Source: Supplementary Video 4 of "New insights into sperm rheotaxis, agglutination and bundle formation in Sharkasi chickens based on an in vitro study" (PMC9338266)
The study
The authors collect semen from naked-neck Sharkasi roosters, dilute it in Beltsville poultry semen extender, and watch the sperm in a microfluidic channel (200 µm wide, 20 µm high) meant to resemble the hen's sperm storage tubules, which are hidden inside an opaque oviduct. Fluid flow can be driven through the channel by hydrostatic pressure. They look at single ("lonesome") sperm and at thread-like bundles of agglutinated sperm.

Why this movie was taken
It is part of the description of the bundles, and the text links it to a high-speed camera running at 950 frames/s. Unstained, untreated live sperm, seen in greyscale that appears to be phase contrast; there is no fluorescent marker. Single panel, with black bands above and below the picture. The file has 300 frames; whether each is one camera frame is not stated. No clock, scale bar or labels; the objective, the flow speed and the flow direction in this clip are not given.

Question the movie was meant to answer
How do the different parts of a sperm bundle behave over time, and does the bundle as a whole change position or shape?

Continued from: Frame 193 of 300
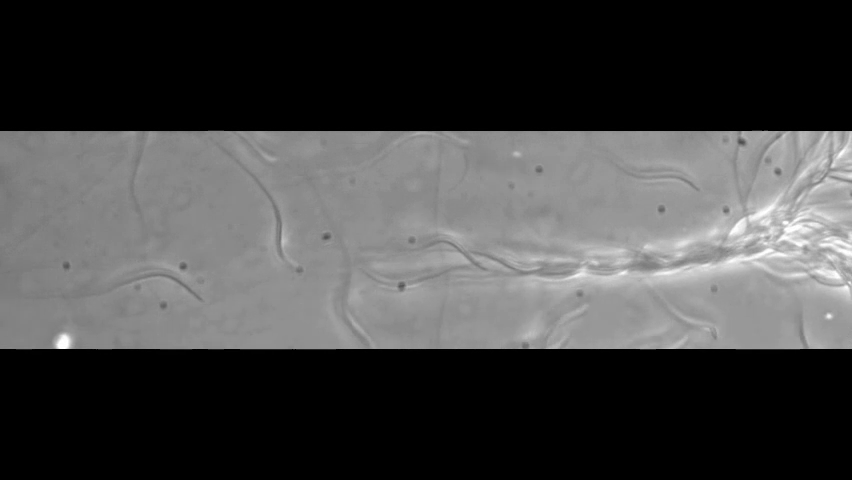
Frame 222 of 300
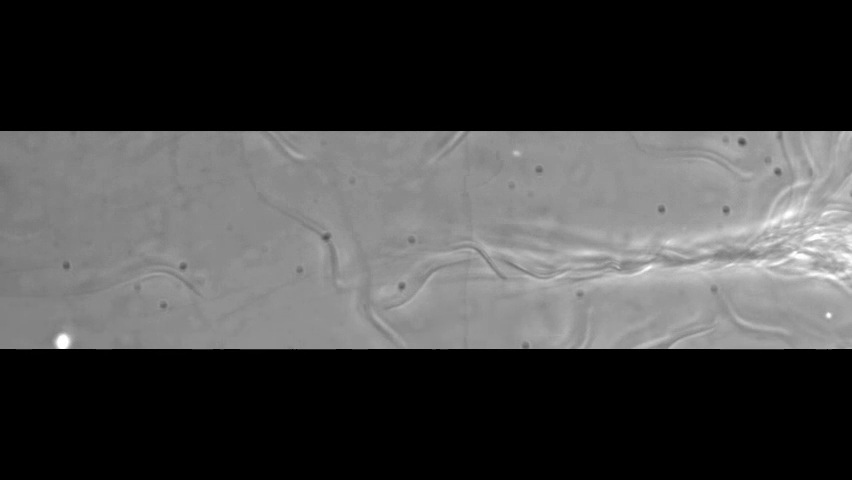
The trunk's bend is reversible: its front part stays curved toward the upper lobe for the first ten frames or so, then straightens steadily through the rest of the interval, although a slight tilt remains. It probably springs back as the tufts redistribute their pull. The upper lobe's cord splits near its base into separate filaments, which regroup into a nearly parallel band and then bow apart. The lower heads are now largely out of view.

At the rear, the crossed sperm makes the opposite bend, as I guessed: its thick end lifts from beneath the trunk within about ten frames, arches, then sweeps backward and down across the axis into an S-shape, still attached.

The bundle's flank filament, the long sperm behind and a thin, almost unbent filament crossing the trunk now creep headward at similar rates, so the bundle's progress looks mostly like passive drift, with little sign of extra thrust. The lone sperm and the peeled sperm move about two to three times as far, consistent with swimming added to drift, while the arched sperm stays stuck.

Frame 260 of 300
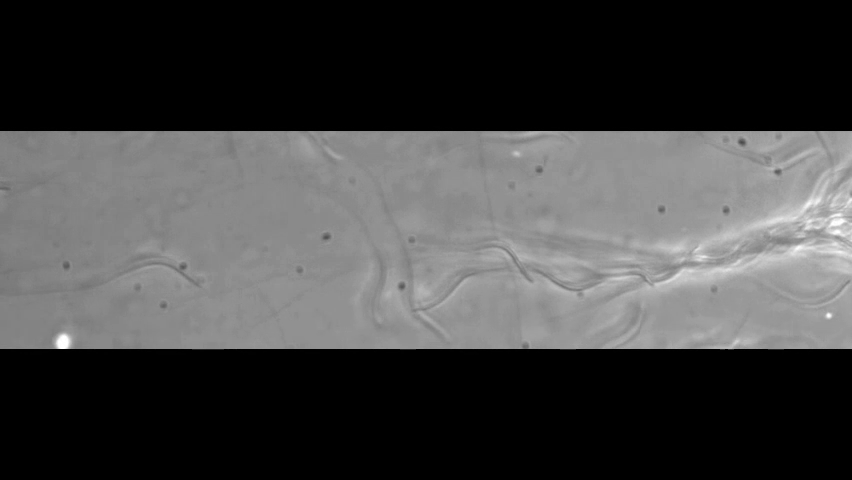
The trunk bends toward the upper lobe again, so this deformation recurs rather than being a single event. It starts around the time lower-front sperm arch away from the axis, then builds gradually over some 25 frames: the split zone rises while the trunk's middle sags slightly. The upper lobe's open loop closes into a nearly parallel band only later, so that gathering probably did not start the bend. Sideways reaction from the arching sperm, or bending by the trunk's own flagella, could do so.

At the rear, the crossed sperm lifts its thick end, arches it, sweeps it down and nearly regains its starting pose after about 35 frames. That is roughly three times the lone sperm's period, perhaps because attachment and neighbours resist its beat.

Another sperm behind the bundle, with no visible attachment, undulates almost as slowly, at about 33 frames a cycle, so a slow rhythm does not require tethering. Compared in similar poses, it gains nearly twice as much ground as the flank filament and the long sperm, consistent with swimming added to the shared drift; the arched sperm remains stuck.

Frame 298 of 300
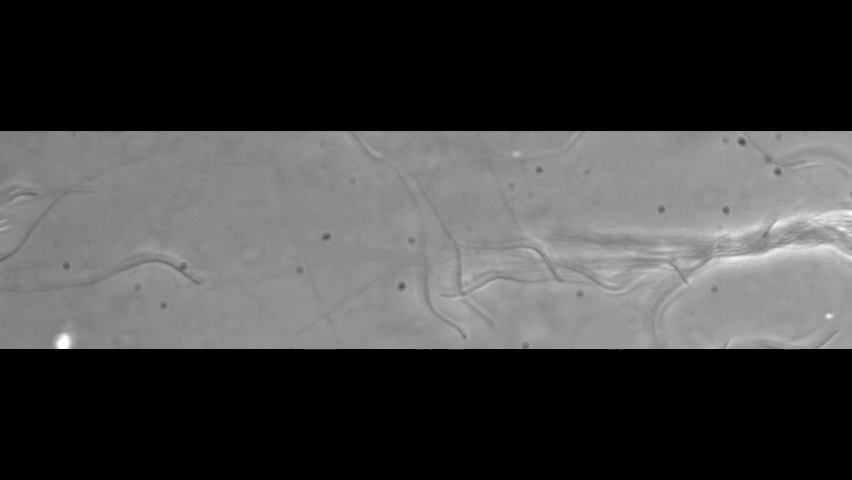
The trunk's second bend relaxes only in part: the front loses much of its curvature early, bends again briefly, and ends as a shallow arch. Its front does not sink back; instead the trunk behind it rises to meet it, so the visible trunk ends straighter but still tilted toward the upper lobe's side. The bright overlap at the split point leaves view as a compact, smoother trunk moves in. The flank filament and a cell crossing the trunk's lower edge advance about equally, so the trunk moves largely as one while its front flexes. Late on, a sperm end lifts from the upper flank, so even packed cells can free an end.

At the rear, the crossed sperm nearly regains its pose after about 38 frames, confirming its slow tethered cycle. The undulating sperm behind it again advances nearly twice as far as the flank filament in similar poses; swimming probably contributes. At least two more sperm enter from behind while the arched sperm stays stuck. Independent local beating thus reshapes the bundle, in large part reversibly, while its slow headward travel still looks mostly like drift.

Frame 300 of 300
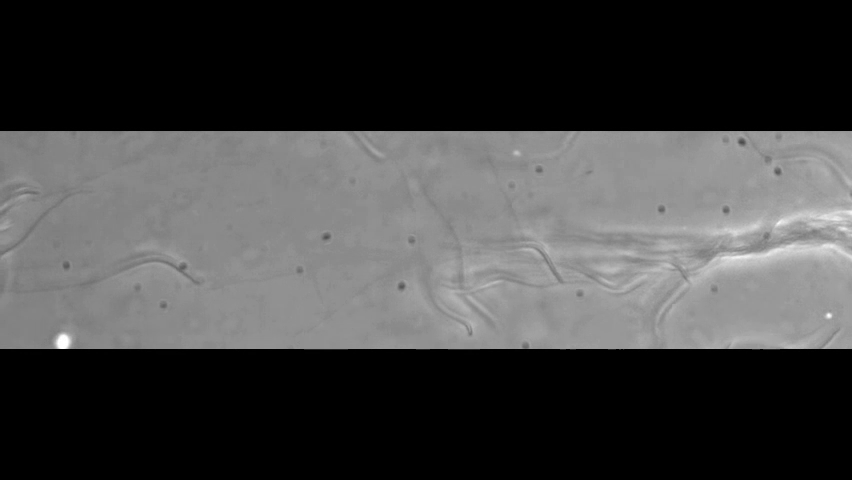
The bundle's overall shape hardly changes over these last two frames, as expected when the interval covers only a small part of even a free cell's roughly 11-frame beat. The front of the trunk keeps its shallow arch, and the crossing cells on its flank edge headward by barely a measurable amount while the arched sperm behind stays stuck.

Beating continues locally. At the rear, the crossed sperm's free thick end advances slightly and its tip curls into a small hook, while part of its thinner region fades, probably tilting out of focus. The sperm end that had lifted from the trunk's upper flank becomes hard to see, so it may have settled back or left the focal plane. Behind the bundle, cells in the newly arrived group flex and extend further into view, and a faint loop joins them. So single cells remain active while the bundle's position and form are nearly unchanged.

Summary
A chicken sperm bundle behaves as many separate flagellar motors held loosely together. A compact trunk, probably mostly aligned flagella, leads into tufts of freer, probably head, ends. Throughout, the tufts beat locally, gathering into cords and splaying again out of step (frames 21–160). Some contacts are weak: tips that met before frame 96 had parted by 106, and a sperm bowed from the trunk's lower flank peeled off by 138 and travelled free by 182. In related work, Sharkasi bundles are held by a dense coat over heads and tails (PMC9640612). The trunk largely held its form until about 182, bent toward the upper lobe by 193, nearly straightened by 222, bent again by about 260 and only partly relaxed by 298. Meanwhile the bundle crept head-first past fixed specks and a stuck sperm; its split zone crossed about a sixth of the field by 182 and had almost left view by the end. A lone sperm kept pace with the trunk until it turned around near frames 127–153; then, heading the bundle's way, it went two to three times as fast. Times are frame numbers because the file's playback rate is unknown.

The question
The movie answers this partly. The parts clearly behave differently: the tufts reshape continually and independently (1, 71, 127), the trunk changes slowly and in large part reversibly (182–298), and a tethered sperm at the rear swings on its own cycle. The bundle as a whole does change position, advancing headward (1, 71, 127, 182), and its front bends as a unit in the later frames. What drives the advance remains unclear. Similar movement of the trunk, a nearly unbent filament, the long sperm behind and, before its turn, the lone sperm favours flow. But flow is unreported here, some of those filaments may be attached to the bundle, and bundle thrust is not excluded: related work reports bundles moving both with and against flow (PMC9640612). The tufts leave view late, so their final shape is unseen.

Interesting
Neighbouring sperm keep different rhythms. The lone sperm cycles in 11–12 frames, the tethered rear sperm in about 36–40, and an undulating sperm with no visible attachment in about 30–33. Tethering may slow a beat but is not needed for a slow one; those cells may be weaker or nearer a surface. High confidence in the timing, low in the cause, with one cell of each kind. Test: compare beat frequency before and after single cells detach, at a known frame rate.

The trunk bends twice toward the same side. Tuft forces, or flagella bending or sliding within the trunk, could cause this. High confidence that it bends, low in the mechanism. Test: trim the tufts by laser, or label a few flagella and track their sliding.

One arched sperm stays in place from at least frame 61 to the end, hardly flexing while others pass. It may be stuck by its front, and quiescent or dead; its flagellum lies rearward, which fits poorly with headward flow unless that part is stuck too. Bundles are known to stick to channel walls (PMC9640612), but a role for such anchoring in storage is speculative here. High confidence in its position, low in its state. Test: viability and mitochondrial dyes, coated versus uncoated channels, and stepped flow.

